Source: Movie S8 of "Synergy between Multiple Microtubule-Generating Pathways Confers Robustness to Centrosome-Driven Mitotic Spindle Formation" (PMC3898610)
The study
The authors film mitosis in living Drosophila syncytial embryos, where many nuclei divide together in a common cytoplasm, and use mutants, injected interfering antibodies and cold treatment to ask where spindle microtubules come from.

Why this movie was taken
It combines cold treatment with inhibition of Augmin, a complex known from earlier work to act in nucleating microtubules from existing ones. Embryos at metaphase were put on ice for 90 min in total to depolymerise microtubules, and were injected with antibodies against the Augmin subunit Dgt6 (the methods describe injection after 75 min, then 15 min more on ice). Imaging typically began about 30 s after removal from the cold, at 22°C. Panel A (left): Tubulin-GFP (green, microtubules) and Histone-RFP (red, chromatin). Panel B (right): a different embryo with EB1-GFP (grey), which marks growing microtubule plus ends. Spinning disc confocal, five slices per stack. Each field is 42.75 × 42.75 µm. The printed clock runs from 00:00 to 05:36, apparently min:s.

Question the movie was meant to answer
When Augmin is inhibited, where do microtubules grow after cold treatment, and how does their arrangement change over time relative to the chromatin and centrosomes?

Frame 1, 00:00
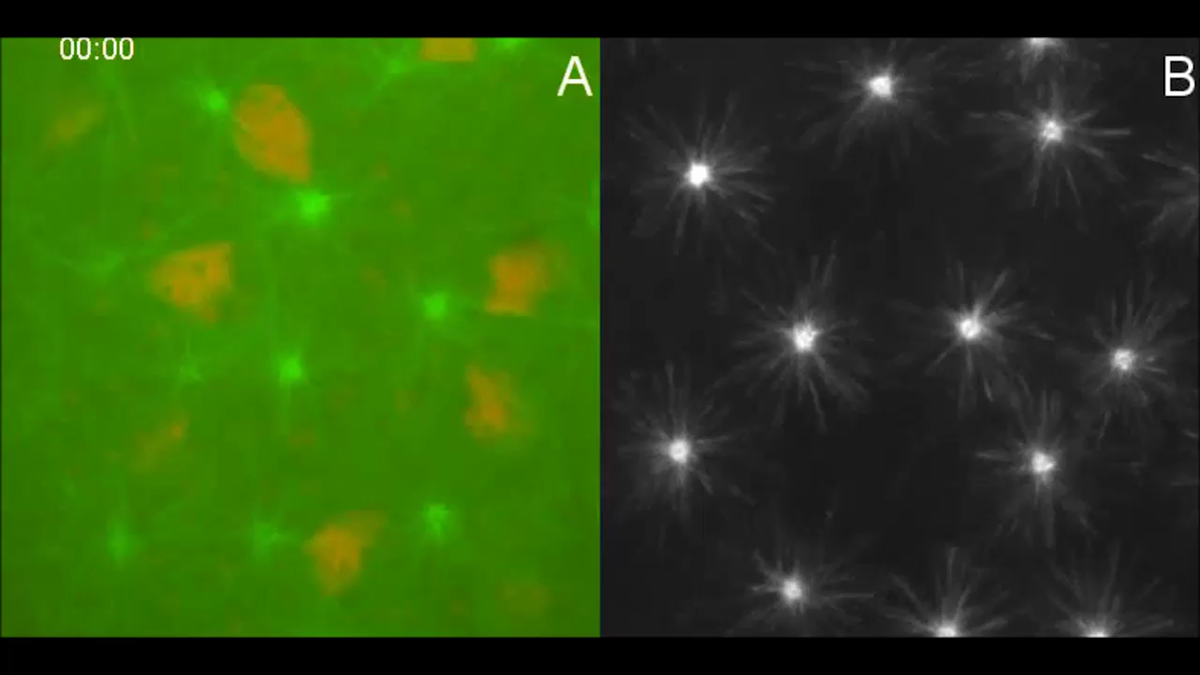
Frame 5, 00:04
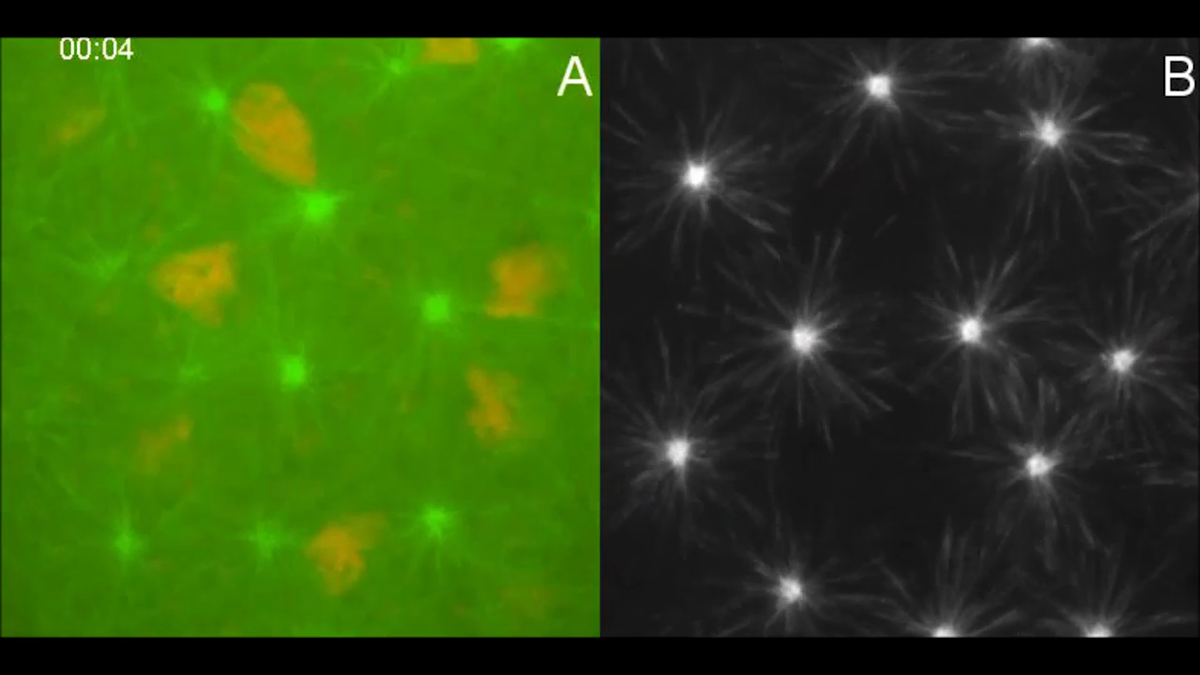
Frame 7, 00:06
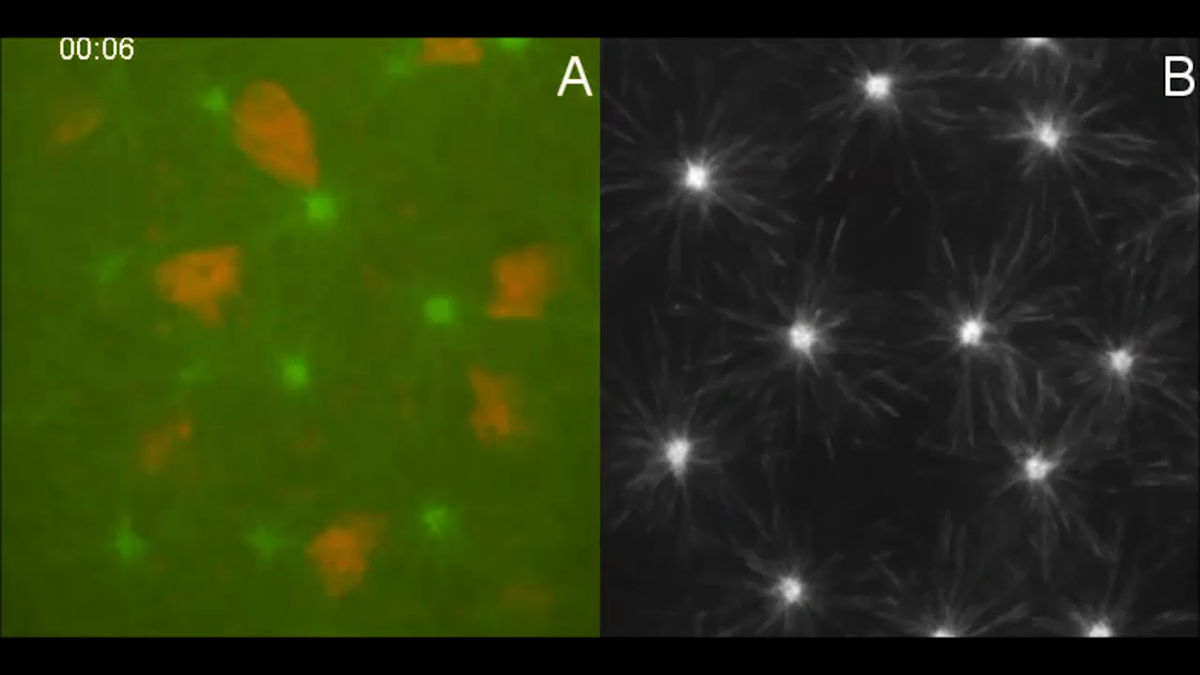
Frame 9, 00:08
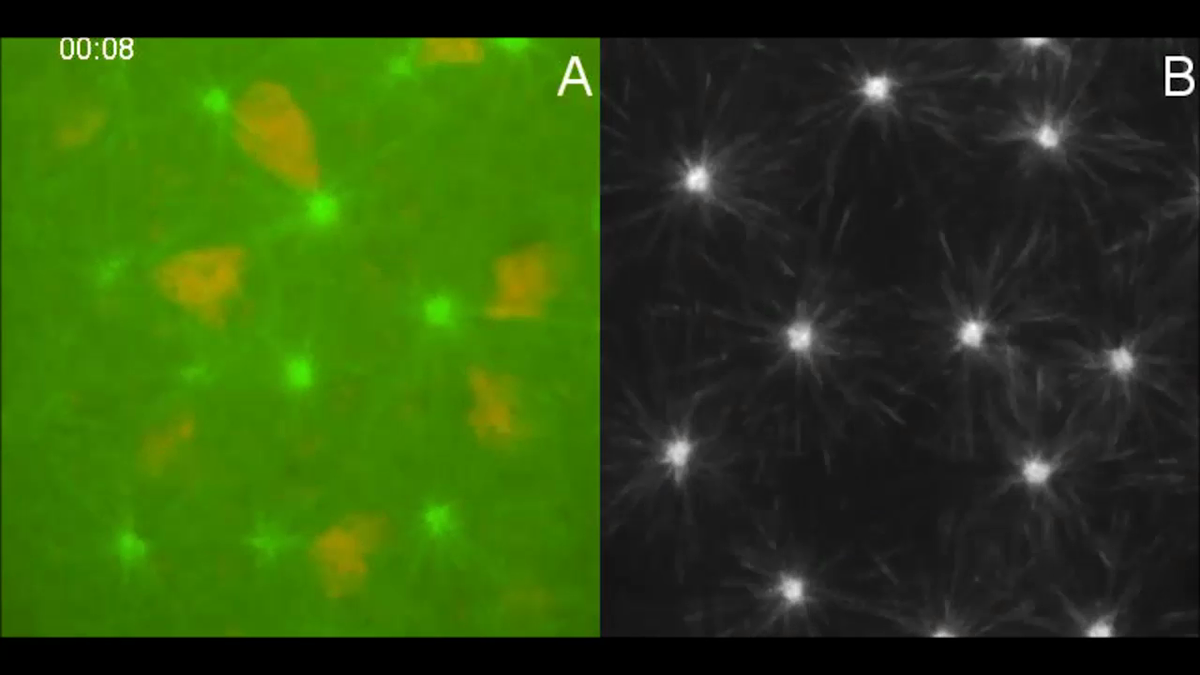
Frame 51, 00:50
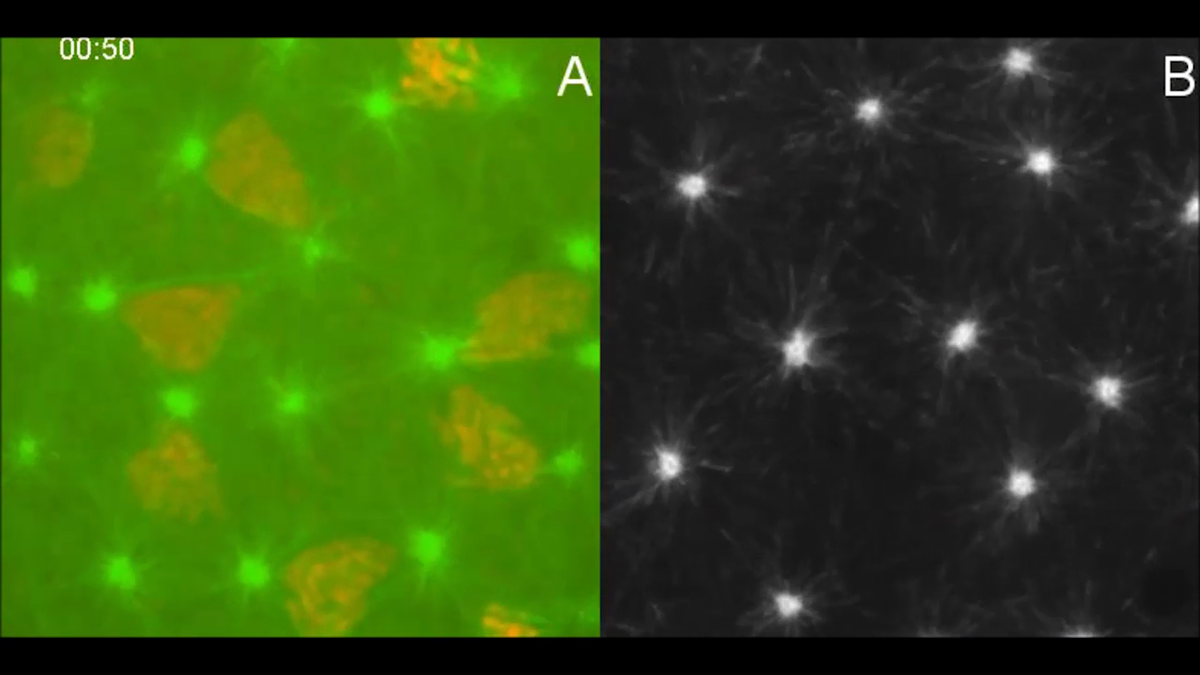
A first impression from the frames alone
One spindle shortens to about a third of its starting pole spacing without a plateau while its neighbour holds. Seen: the upper-left poles close from about 14.5 µm at 00:00 to 12 at 02:26, about 11 at 03:20, 7.6 at 04:28 and 5 at 05:36. The closing is fastest, about 3 µm/min, after the EB1 array has become dense. Relative to the left central centrosome, mainly the left pole moves inward early, and later both do. Both stay sharp. The upper-right pair about 10 µm away holds near 9.5 µm. Established: Ncd-type motors pull inward and kinesin-5 pushes outward. Inference: the faster phase after bundling suggests that microtubule overlap powers collapse, perhaps toward a monopole, rather than sparse microtubules failing to resist. Why neighbours in one cytoplasm diverge is unexplained.

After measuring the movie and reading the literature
Some Augmin-blocked spindles shorten during recovery from cold
In chilled fly embryos with Augmin blocked, four of seven measurable spindles in two embryos shortened after warming, one of them from about 14 to 5 µm; the cause was not tested, and the chilled controls available do not match the starting spacing or the length of filming.

A spindle keeps its length because forces pushing its poles apart balance forces drawing them together. The first reader saw one pair of poles close steadily in an embryo with Augmin blocked, recovering from cold, while a neighbour held.

What the evidence lacks comes first. There is no cold-treated embryo given control antibody, no depth-resolved tracking, and one embryo per panel. None can be supplied from these files, so cause is untested.

The closing itself is real: about 14.4 µm at the start, 11.8 at 02:26, 11.0 at 03:20, 7.5 at 04:28 and about 5.1 at the end, fastest at 2.8 µm/min. Tilt would need a depth offset of about 10 µm or more, yet both poles stay bright and sharp. The scale agrees with Fig 5B.

It is not unique. Three of four spindles in panel B and one of three in panel A shorten, four of seven in all. The central pair ends at 9.6 µm, the lower-right at 7.3, and the panel A pair goes from 12.6 to about 7. The three in panel B change slope between 03:03 and 03:23; the panel A pair closes earlier, so that timing does not repeat. The neighbour that held had one pole dim, probably out of focus, until after 03:10.

In other movies, none of three control cold pairs shortens, but these began at 8.8-9.8 µm and were filmed for only 3:50. None of five anti-Dgt6 pairs without cold shortens. Against a role special to Augmin, wide d-hurp pairs also shorten after cold.

The proposed cause, dense overlap powering collapse, is not supported. The upper-right spindle had the highest EB1 signal for most of the film and held; slow closing began with EB1 near baseline; and compaction itself raises density. No motor was perturbed.

My reading, at about 45%, is that spindles rebuilt mainly from asters hold their spacing poorly, with outcome set by starting geometry. Return from over-wide spacing (25%), injury or uneven antibody (17%) and overlap-driven motors (12%) remain open.

The paper comes close: it reports asters collapsing when Augmin and DSpd-2 are both reduced, argues that stable bipolarity needs a minimum number of microtubules, and reports collapsed d-tpx2 spindles after cold. It does not describe closure in this movie, and Fig 5B and 5D stop near 240-250 s. Force balance in embryo spindles and shortening of arrested spindles after another insult are known. What is left as new is a measured, uneven shortening in four of seven spindles under anti-Dgt6 alone after cold: a new case of a known kind.

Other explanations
1. Return from over-wide spacing toward a preferred length, independent of Augmin. FOR: d-hurp cold pairs shorten when wide (13.8 to 9.3, 12.0 to 8.7) and lengthen when narrow (7.0 to 10.9) (some pairings uncertain); upper-left started widest. AGAINST: upper-left passes 9-10 µm without slowing; lower-right, starting at 9.5, ends at 7.3; panel A's widest-ending spindle lengthens to 14.1. About 25%.
2. Overlap-powered motor (Ncd-type) collapse, as the first reader proposed. FOR: the fastest phase follows EB1 build-up. AGAINST: upper-right had the highest EB1 until about 04:28 and held; about 1 µm/min closing occurs with EB1 near baseline; EB1 values near the slope change are similar (33, 29, 26) while rates differ about 2-fold; compaction itself raises density. No motor was perturbed. About 12%.
3. Injury, uneven antibody or late deterioration after cold and injection. FOR: similar time of change in one embryo; no injected cold control. AGAINST: poles and EB1 comets persist. About 17%.
4. Tilt, drift or scale artefact for upper-left: under 1%.

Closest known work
Nearest: PMC3898610 (opened, source): asters collapse onto each other with anti-Dgt6 + low anti-DSpd-2, and d-tpx2 spindles collapse after cold. Same: bipolar spacing fails when microtubule generation is reduced. Left as new: measured pole closure in anti-Dgt6 alone after cold, with strong centrosomes and rising EB1, in 4 of 7 spindles.
PMC5192431 (passages opened): Drosophila embryo spindle length held by kinesin-5 sliding against minus-end depolymerisation; no Augmin loss or cold.
PMC9671068 (passages opened): metaphase-arrested embryo spindles become shorter after ER disruption; same kind of shortening, different cause.
PMC9445969, PMC9393730 (abstracts seen only): kinesin-5/kinesin-14 balance and collapse in other cells.
Civelekoglu-Scholey 2010 (prometaphase force balance, recalled as likely close) was searched for, not returned and not read.

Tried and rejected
Tilt: rejected for upper-left. Whole-field contraction: upper-left to central midpoints widen 16.1 to 17.8 µm and central to upper-right is constant, but central to lower-right (14.8 to 11.1) and upper-left to upper-right (17.4 to 11.9) narrow, so not uniform. Scale error: rejected by Fig 5B. EB1 density as a simple predictor: fails for upper-right. Automatic S10 panel C tracks jumped or merged and are not used; S6 tracks were used only for five pairs checked by eye (14-19, 11-18, 1-22, 3-15, 8-17). My first version gave 5.9 µm for the panel A pair; corrected to about 7. It also implied that a common start time was general; it is seen in panel B only. Weaknesses: panel A right-hand spindle has two candidate left poles (11.5 to 12.9, or 8.6 to 9.5 µm; neither shortens); d-hurp pairings share poles and are partly uncertain.

